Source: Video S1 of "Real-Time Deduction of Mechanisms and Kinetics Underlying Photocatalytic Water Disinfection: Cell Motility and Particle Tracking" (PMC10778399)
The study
The authors expose Escherichia coli to titanium dioxide (TiO2) nanowires and UV-A light, and use microscopy and particle tracking to follow cell motility, cell viability and the way cells and nanowires interact.

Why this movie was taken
It is the "before" recording of the full treatment (nanowires plus UV-A); a companion movie shows the sample after 1 h of UV-A. Cells, wild-type strain AW405 according to the methods, are suspended in deionized water in a culture dish whose floor is coated with dried TiO2 nanowires, at room temperature. Single panel, greyscale phase microscopy (the methods state a 10x phase objective and a CCD camera), with no fluorescent marker. Both nanowires and bacteria are in view and look similar in phase, so shape alone may not separate them. 150 frames; frame interval not stated. Scale bar 10 µm. The "Vaddiraju Lab" text is a label.

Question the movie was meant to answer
Before any UV-A exposure, what movement, if any, do the cells show, and how do they behave near the nanowires?

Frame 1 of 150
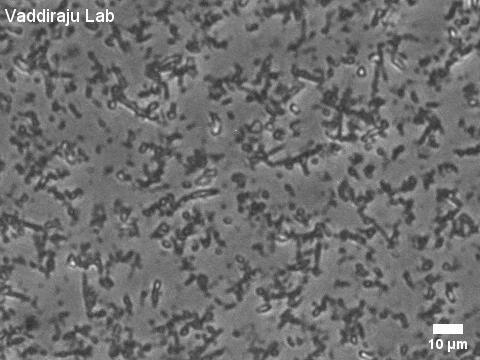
Two players share this dish: E. coli AW405, a strain wild-type for motility and chemotaxis, and a floor of dried TiO2 nanowires. In other work, such cells swim by rotating several flagella with motors driven by the proton motive force across the inner membrane; runs of roughly 20 µm/s alternate with tumbles that reset direction. In deionized water they have no added nutrients and must power this from internal reserves. Under UV-A, TiO2 generates reactive oxygen species that attack the cell envelope, so motility can report damage, since a leaky membrane cannot sustain the motors. Without UV-A, that photochemistry should be largely idle, making this the baseline for the wires' physical effects alone.

At this moment the floor is crowded. Straight, thin bodies of about 10–20 µm are probably nanowires or bundles, while bodies of about 1–3 µm fit single E. coli, the rounder ones perhaps cells seen end-on. Short wire fragments could look the same. Many short bodies lie along or at the ends of the long ones, and others sit in open gaps, so cells may be both wire-associated and free. One frame cannot separate adhesion from chance overlap, nor show who is swimming; displacement in later frames will be the better test.

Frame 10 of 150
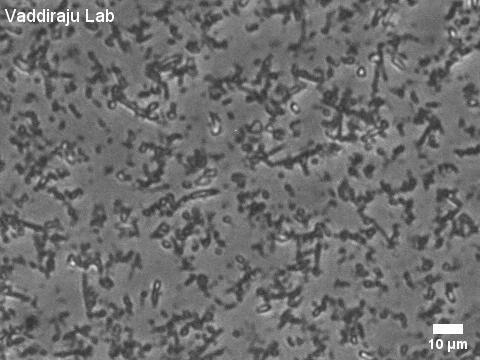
Many cells are swimming, even though most of what fills the view stands still. Small, faint dark bodies, each about 1.5–2 µm across and so the size of single E. coli, slide over and between the coating. Of roughly 100 that can be followed here, about 15 advance more than 0.2 µm per frame, for net shifts of 2–3 µm. Their headings differ and the coating does not shift, so no common flow carries them; flagellar propulsion is the likely cause. One heads through open floor toward the long wire, while another crosses that wire's end without stopping.

Many of the remaining small bodies only jitter about one place, as cells that are idle, tethered or merely diffusing would. The dense, motionless layer of long and short bodies is therefore probably mostly nanowires and their fragments, with some stuck cells among them. In other work the flagellar motor runs on the proton motive force and its speed follows it (PMC8406135), so the runners probably still have energised membranes despite the nutrient-free water.

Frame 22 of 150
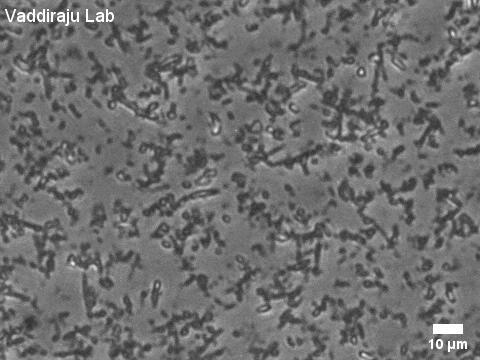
Swimming cells now show clear straight runs. One leaves the side of the upright wire and covers about 6 µm in 12 frames, and another crosses an open gap far from the tangle at nearly the same pace but in a different direction. Equal steps repeated along one line are what a rotating flagellar bundle gives; Brownian steps would change direction from frame to frame. About 18 of 100 followed bodies move at more than 0.2 µm per frame, so the active cells are a minority of those in view, and they differ several-fold in speed.

The coating stays fixed beneath them. An exception is a larger ring-like body held beside the wire tangle, which dims and looks more elongated while its centre moves far less than its length. It is probably a loosely attached cell, aggregate or wire fragment that tilts about its contact, and thermal forces could do that. Its stillness contrasts with the runners passing elsewhere, so the two behaviours, attachment and swimming, coexist before UV-A.

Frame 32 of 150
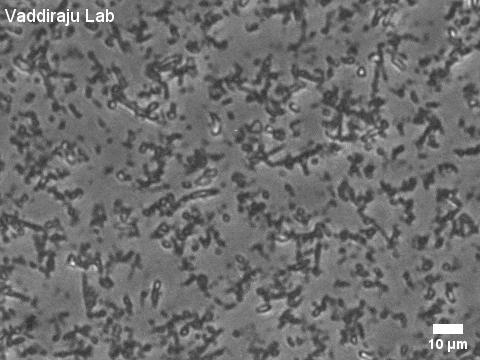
The same swimmers hold their course, which shows how persistent the runs are. The cell that left the upright wire advances another 5 µm in 10 frames, and the one in the open gap another 4 µm, both with hardly any turn. In other work on this strain, a nearby solid surface suppresses tumbling and lengthens runs in still fluid (PMC5082759); these cells are in or near focus with the floor, so the same effect may be keeping them straight. I see no clear tumble in these two.

A third cell moves steadily past a cluster of short bodies and another keeps heading toward the long wire, so nearness to the coating does not by itself stop a cell. Other small bodies only shuffle about one spot; they may be unpowered, loosely tethered, or swimming mainly toward or away from the viewer.

The ring-like body beside the tangle stays dim, then begins to regain its bright centre. With its long axis barely turned so far, a tilt remains the simplest reading, and its behaviour says little about the motors of the free cells.

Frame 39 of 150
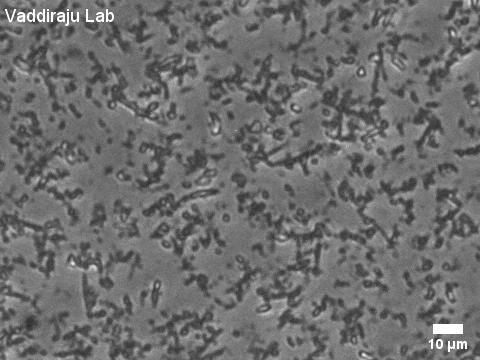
Cells keep swimming through the field while the nanowires stay fixed. The fast cell nears the corner of the view, another runs along open floor toward the ladder-like wire frame, and a third leaves the small group beside the tangle and heads for the long wire. Roughly a fifth of the followed bodies move faster than 0.2 µm per frame. That the active share holds from interval to interval means the motors have a steady energy supply, presumably from internal reserves, since the water supplies none.

On the left of the field, a nanowire about 10 µm long swings on one end, its free end moving sideways by a few micrometres. A wire attached at a single point can pivot in thermal motion, and passing cells could add small pushes, though I see none strike it. So not every moving object is alive; the coating has loose parts too, and the swinging of a hinged rod has to be told apart from a cell's steady run.

The ring-like body beside the tangle regains its bright centre without leaving, which fits a reversible tilt.

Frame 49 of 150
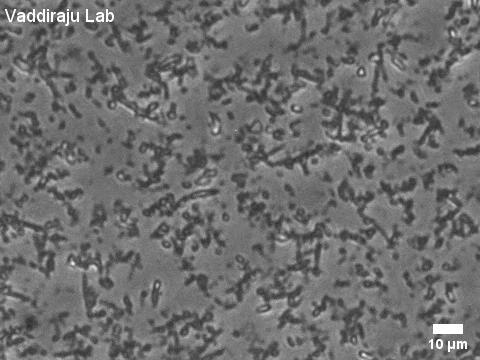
Swimmers pass close to nanowires without being drawn in. One cell finishes its run along the ladder-like frame's outer side, another crosses above the middle of the field, and the cell from the small group reaches the long wire and goes over it on a straight line. They cover about 4–5 µm in 10 frames, about twice their own length. Crossing a dark wire without slowing suggests they swim a little above it; attraction strong enough to capture a passing cell would have bent or ended those paths.

The hinged wire at left keeps swinging the same way, and its free end has now moved several micrometres since the swing began. Thermal motion would reverse sooner or later, so the coming course of the swing matters for whether something else is pushing it.

The ring-like body beside the tangle turns its long axis slightly in the floor plane while keeping its place. This is small next to the runs, and a compliant contact could allow it with no motor at work. Attachment is thus the state of some bodies, while free cells swim on around them.

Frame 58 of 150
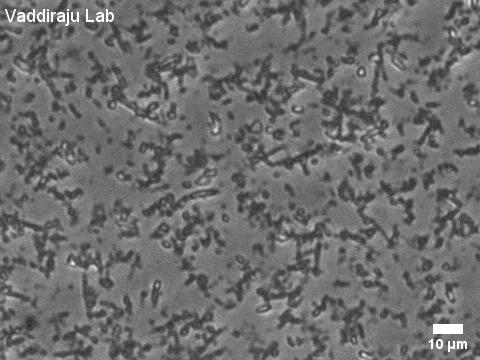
Cells continue to swim in many directions, with about a quarter of the followed bodies now faster than 0.2 µm per frame. The cell below the ladder-like frame gains another 4.5 µm in nine frames, others enter from the upper edge, and one slides toward the upright wire. Two directions at once, toward wires and away from them, argue against a general pull from the coating.

The cell that had been heading for the long wire slows sharply beside a cluster of short bodies at its near end. It may have met an obstacle, reoriented toward or away from the viewer, or touched the floor; its flagella cannot be seen, so the cause is open. In packed gels, E. coli alternate directed hops with spells of trapping in tight places (PMC6502825), and a patchy coating could act in a similar way.

A small dark body in the gap below the long wire jitters over about a micrometre and gets nowhere. It lacks the straight steps of the runners, so it is probably diffusing near the floor or loosely tethered.

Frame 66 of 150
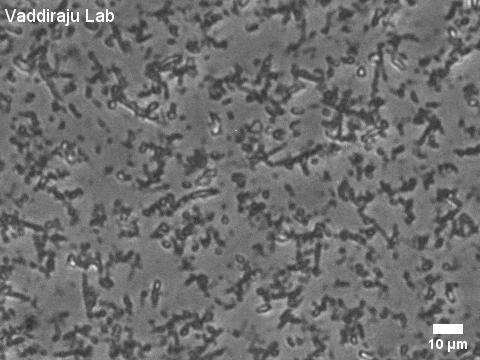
One swimmer is now paused while others run past, so motility is intermittent within single cells as well as varied between them. The cell beside the cluster at the near end of the long wire hardly advances through this interval, having come there at about 0.3 µm per frame. A wire or floor contact, or a tumble that pointed it off the plane, could each hold it; it remains visible, so it has not swum far out of focus.

Elsewhere the cell below the ladder-like frame, one passing along the outer side of the upper tangle and one at the lower left all go on in straight lines, gaining about 3 µm each. Their share of the followed bodies stays near a quarter.

The hinged wire at left stops swinging and starts back. A reversal like this fits a rod free at one end and driven by random forces better than a one-way push.

The ring-like body beside the tangle loses its bright centre and lies with its long axis turned from its earlier angle, still in place. The small body in the gap below the long wire keeps jittering without travelling.

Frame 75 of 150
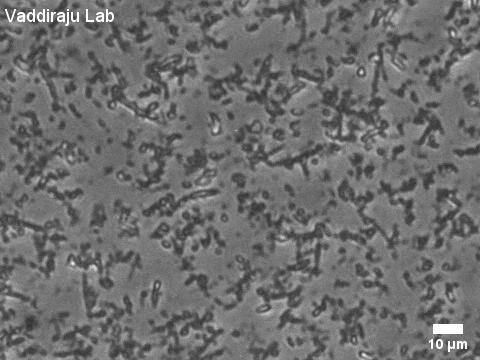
Runs start and persist close to the wires. A cell inside the ladder-like frame moves straight out toward its upright bar, covering nearly 4 µm in nine frames, while the cell outside that frame gains another 4 µm the opposite way. Two cells swimming past each other around the same structure make a local current an unlikely cause and leave self-propulsion as the better one. Another travels along the outer side of the tangle, and one that had passed the end of the long wire now descends through the gap beyond it.

The paused cell beside the cluster stirs only a little. If it were dead or firmly stuck it should stay there; if it is caught or reorienting it may leave, so its next moves will separate these.

The hinged wire has swung part of the way back, and the ring-like body beside the tangle lies flat and dim in place. The small jittering body in the gap fades toward the end, which fits a slight change in height above the floor, as its position hardly changes.

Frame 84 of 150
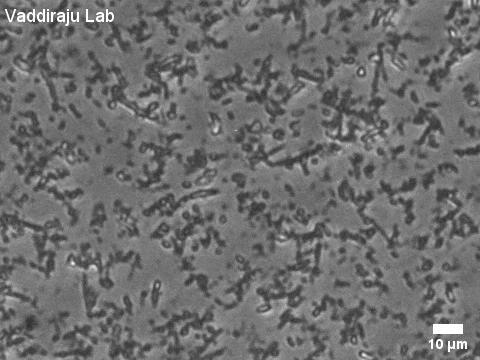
The paused swimmer moves off again. The cell that stalled beside the cluster near the long wire starts away along roughly its earlier heading, so it was neither dead nor firmly bound. A passing hold followed by release is what trapping at an obstacle would give; a spell of swimming toward the viewer could look alike.

A second cell passes straight over the upright bar of the ladder-like frame, gaining about 3 µm with no deflection, so it probably swims above it. A third appears at the far end of the long wire and enters the gap below, so that gap holds both a runner and the small jittering body, which shows that the two states are not set by place alone.

More than a quarter of the followed bodies now exceed 0.2 µm per frame. The ring-like body beside the tangle remains flat and dim. Since cells swim freely around it, its holding is local, set by its own contacts, and cannot stand for the population.

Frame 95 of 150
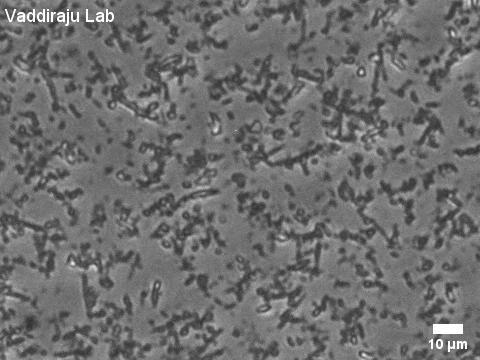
Swimming is now easy to see around the wires. The cell that crossed the ladder-like frame's upright bar gains about 5 µm in 11 frames, while the runner in the gap below the long wire covers over 4 µm toward that frame. Another darts past the end of the curved wire. The once-paused cell has regained its former speed, about 0.35 µm per frame, and heads across the end of the long wire.

This recovery suggests that its flagella and proton motive force survived whatever held it. It also means that a momentarily still cell cannot be counted as immotile; only a longer watch can tell a pause from loss of motility. That matters because a test of photocatalytic damage must compare durations as well as single displacements.

The ring-like body beside the tangle turns its long axis further, now visibly past its starting direction, while its neighbour also changes angle. Both stay near their places. The ring below the curved wire loses contrast with little sideways motion, so it may be rising slightly from the floor.

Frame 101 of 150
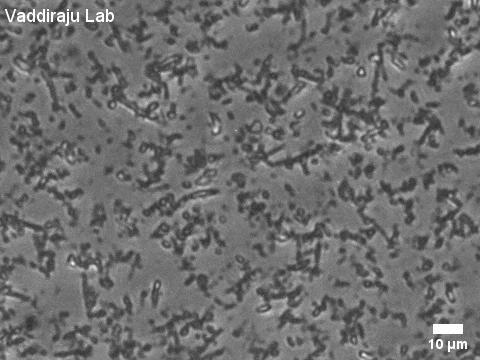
Several cells keep running as one attached body changes posture, so the two events can be compared directly. A swimmer leaves the edge of the upper tangle, another approaches from the cluster above, and the formerly paused cell crosses the end of the long wire; each advances about 2 µm in six frames along a steady line.

In the same span the ring-like body beside the tangle goes from a dim, leaning outline to a compact shape with a bright centre, within only a few frames and almost on the spot. Because neighbours do not brighten with it, a general focus change is unlikely; the body has probably tilted up about its contact. The approaching swimmer is still several micrometres away, so a collision did not cause this. A weak second contact letting go under thermal force would be enough, and a motor is not excluded if the body is a cell.

Posture changes like this move a body by less than its length. The runners' steps add up along one line, so swimming and rocking remain easy to tell apart.

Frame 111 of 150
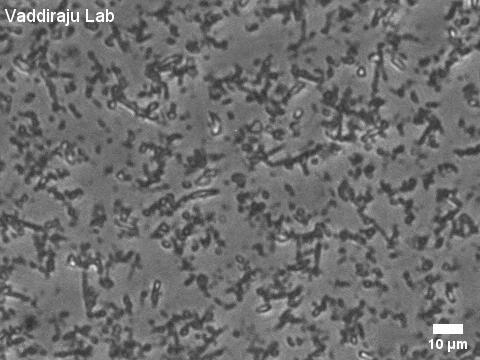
A swimmer comes close to the raised, ring-like body beside the tangle, giving a direct look at how a running cell treats an obstacle. It slips out from under the cluster above and covers nearly 4 µm in 10 frames, straight toward that body, and does not slow as it leaves the dark cluster. Another swimmer that left the tangle's edge descends past it toward the long wire. Neither shows any sign of being pulled aside by the wires it passes.

The cell that had once paused is over the end of the long wire, still at about 0.35 µm per frame, and the runner in the gap beyond nears the ladder-like frame. About 23 of 100 followed bodies move at more than 0.2 µm per frame.

The ring-like body stays bright-centred, its long axis turning steeper in the same sense as before, slowly and in place. One-way turning would be expected of a motor-driven tethered cell, but the whole change is still under half a turn, which rotational Brownian motion could also give.

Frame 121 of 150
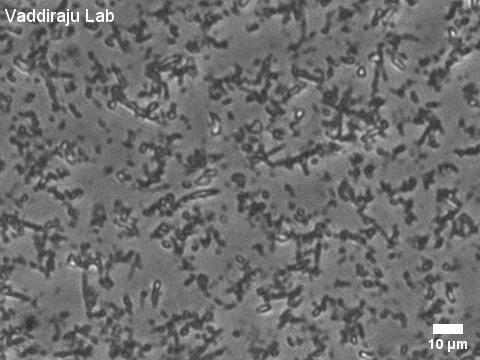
Swimming cells are as common as before, with about 29 of 101 followed bodies faster than 0.2 µm per frame. One long, nearly straight run continues from the upper edge, gaining about 4 µm in 10 frames, and another cell closes on the upright wire at the same pace from the other side. Runs this straight over many body lengths suggest flagellar bundles that stay formed, with few tumbles.

The swimmer nearing the raised, ring-like body slows from its earlier pace as it arrives, then its outline merges with that body's. The body brightens but does not shift, so I cannot tell contact from simple overlap; in either case one cell's arrival was not enough to free or drag it. Meanwhile the runner that crossed the gap below the long wire goes on over the ladder-like frame's edge, where its contrast becomes hard to follow.

The body's strong bright centre and darker end would fit one end lifted and the other near the floor. The optics cannot confirm this, and the arriving cell may itself make part of the darker outline.

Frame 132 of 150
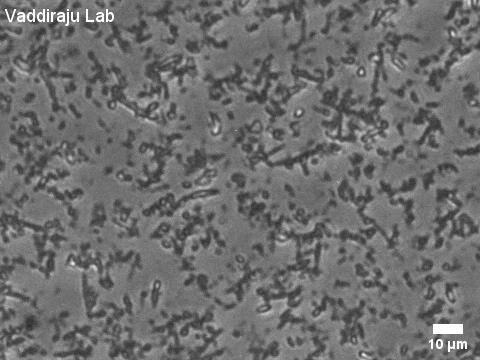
The once-paused cell, having gone over the end of the long wire, crosses into the gap beyond at about 0.3 µm per frame. It has now travelled some 30 µm from where it began, interrupted by only one clear pause. Its path past a wire and a cluster shows that the coating can delay a cell without keeping it.

Other runs go on: the long straight run from the upper edge gains about 4 µm in 11 frames, a cell at the field's edge moves faster, near 0.5 µm per frame, and another sets out below the tangle's right side. Such differences in speed could come from differences in proton motive force, in flagellar number or in height above the floor; the movie does not separate them.

The ring-like body beside the tangle stays bright-centred and compact, and its darker end is less distinct, as it would be if a cell that overlapped it had moved off or dropped out of view. It shows little turning now. With no carried turn, thermal motion on a flexible contact is sufficient.

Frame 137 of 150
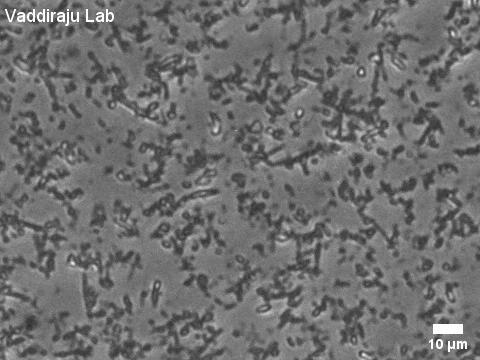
A swimmer appears to turn back in the gap below the long wire. The cell that had crossed the wire's end slows nearly to a halt and shifts onto a sharply different heading. Its nearest coating is a few micrometres away, so a collision is less likely than a tumble, a contact with bare floor or a turn out of the plane; the turn is small and brief, so I am not sure which.

The other runners keep going, each about 2 µm in five frames: one past the side of the upper tangle, one beyond the ladder-like frame, and one from the tangle's edge that has reached the long wire. The coating between them holds still.

The ring-like body beside the tangle stays bright-centred in place. In the cluster next to the small group, a short body seems to gain a brighter centre while its ring-like neighbour holds steady, perhaps by tilting up; the change is close to the flicker. These bodies are held, but the cells around them plainly are not.

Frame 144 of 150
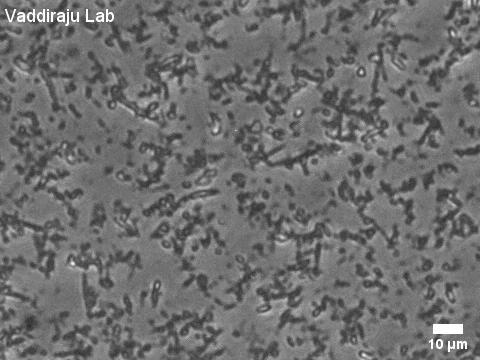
Cells still swim late in the recording, although fewer than earlier exceed 0.2 µm per frame, about 18 of 110. One passes the side of the upper tangle, gaining 3 µm in seven frames after a long climb along it, another runs beyond the ladder-like frame, and a third sets out through the gap below the long wire, where small bodies otherwise jitter. I would not read the lower count as exhaustion, since cells enter and leave focus and the difference is small.

Passing along the tangle for so long without being captured again shows that nearness to nanowires is not enough for adhesion. In water of such low ionic strength, repulsion between surfaces of like charge reaches farther, and that could help keep cells off the wires; if the wires carry the opposite charge here, this explanation would fail.

The ring-like body beside the tangle rocks slightly and stays, and the brighter body in the cluster keeps its look. Both fit thermal motion on compliant contacts, and neither carries a turn through in one direction.

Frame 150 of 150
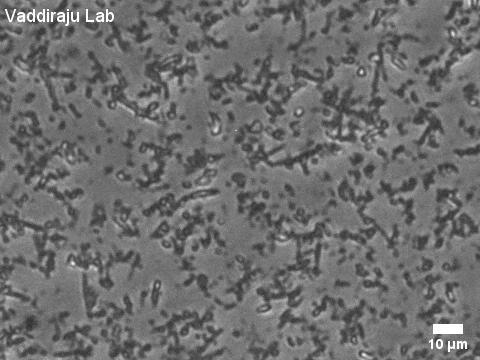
The recording ends with cells still swimming. The one that set out across the gap below the long wire goes on, as does another beyond the ladder-like frame, each gaining about 2 µm in six frames, and the cell that climbed along the tangle is still moving away. Around a hundred small bodies can be followed, and those not running jitter about their places.

Before UV-A, then, the living part of this system is mixed: a minority swims in long straight runs at any moment, many wander or rock nearby, and a still coating lies beneath. Runners pass over and beside wires and keep their course, so nanowire contact in the dark neither gathers them nor stops them. The clearest pause ended with the cell resuming its run.

The ring-like body beside the tangle, and the faded ring below the curved wire, are still held or hovering near where they were. Their identity is uncertain and they do not represent the cells. Because sustained swimming is present here, its loss after UV-A would carry information about damage to motors or membranes, although immobility alone would not prove death.

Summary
E. coli swim by rotating flagella with proton-motive-force-driven motors (PMC8406135). Here, in deionized water over a TiO2 nanowire floor, many cells do swim. From frame 1 to 150 a dense layer stands still, probably mostly wires and fragments, but about 100 small dark bodies, 1.5–2 µm across, can be followed over it at any time. Roughly 15–30 of them exceed 0.2 µm per frame in most intervals. The best runs are long and straight: 22 µm in frames 2–49, 24 µm in frames 25–83 and 36 µm in frames 37–150. Headings are spread all round while the coating does not shift, so flow cannot explain them.

Other bodies jitter or rock in place. The ring-like body beside the upper tangle tilts, turns its long axis through more than 90° over the movie and shifts about 2 µm. A wire at left swings 30–40° on one end in frames 25–57, then partly back. Thermal motion could explain both.

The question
Before UV-A, the cells show vigorous directed swimming alongside Brownian-like jitter. About 80 of 267 longer tracks move more than 4 µm within 20 frames. In the companion recording after treatment none of 382 does, which supports loss of sustained swimming, though it is one field of each.

Near nanowires, cells mostly pass. One crosses the ladder-like frame's upright bar (frames 63–97) without deflection, another follows the upper tangle's side for over 30 µm, and more than half the swimmers cross over dark bodies. Slowing occurs too: one cell stalls beside a cluster around frames 57–80, then resumes. I saw no clear lasting capture and no gathering at wires.

The frame interval is unknown, so speeds in µm per second are not measured. Height above the floor is not resolved, so crossing does not show contact. Some still bodies may be stuck cells, and motility does not measure viability.

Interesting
First, the stalled cell regains its earlier speed and roughly its heading. It could have been trapped at an obstacle, as E. coli are in packed gels (PMC6502825), or have swum briefly out of the plane. I am confident of the pause, not its cause. Three-dimensional tracking with labelled flagella would separate them.

Second, the runs are unusually straight, with few sharp turns. A nearby surface suppresses tumbling in this strain (PMC5082759), which may be at work, but short tumbles could be missed. My confidence is moderate. Comparing run lengths at several heights, with and without the wires, would test it.

Third, at each moment many small bodies only jitter. They may be non-motile cells, cells between runs or wire debris; several switch between slow and fast spells. I am fairly sure the mixture is real, but not of its makeup. A membrane-potential dye together with timed tracking, before and after an uncoupler, would tell which cells lack power.

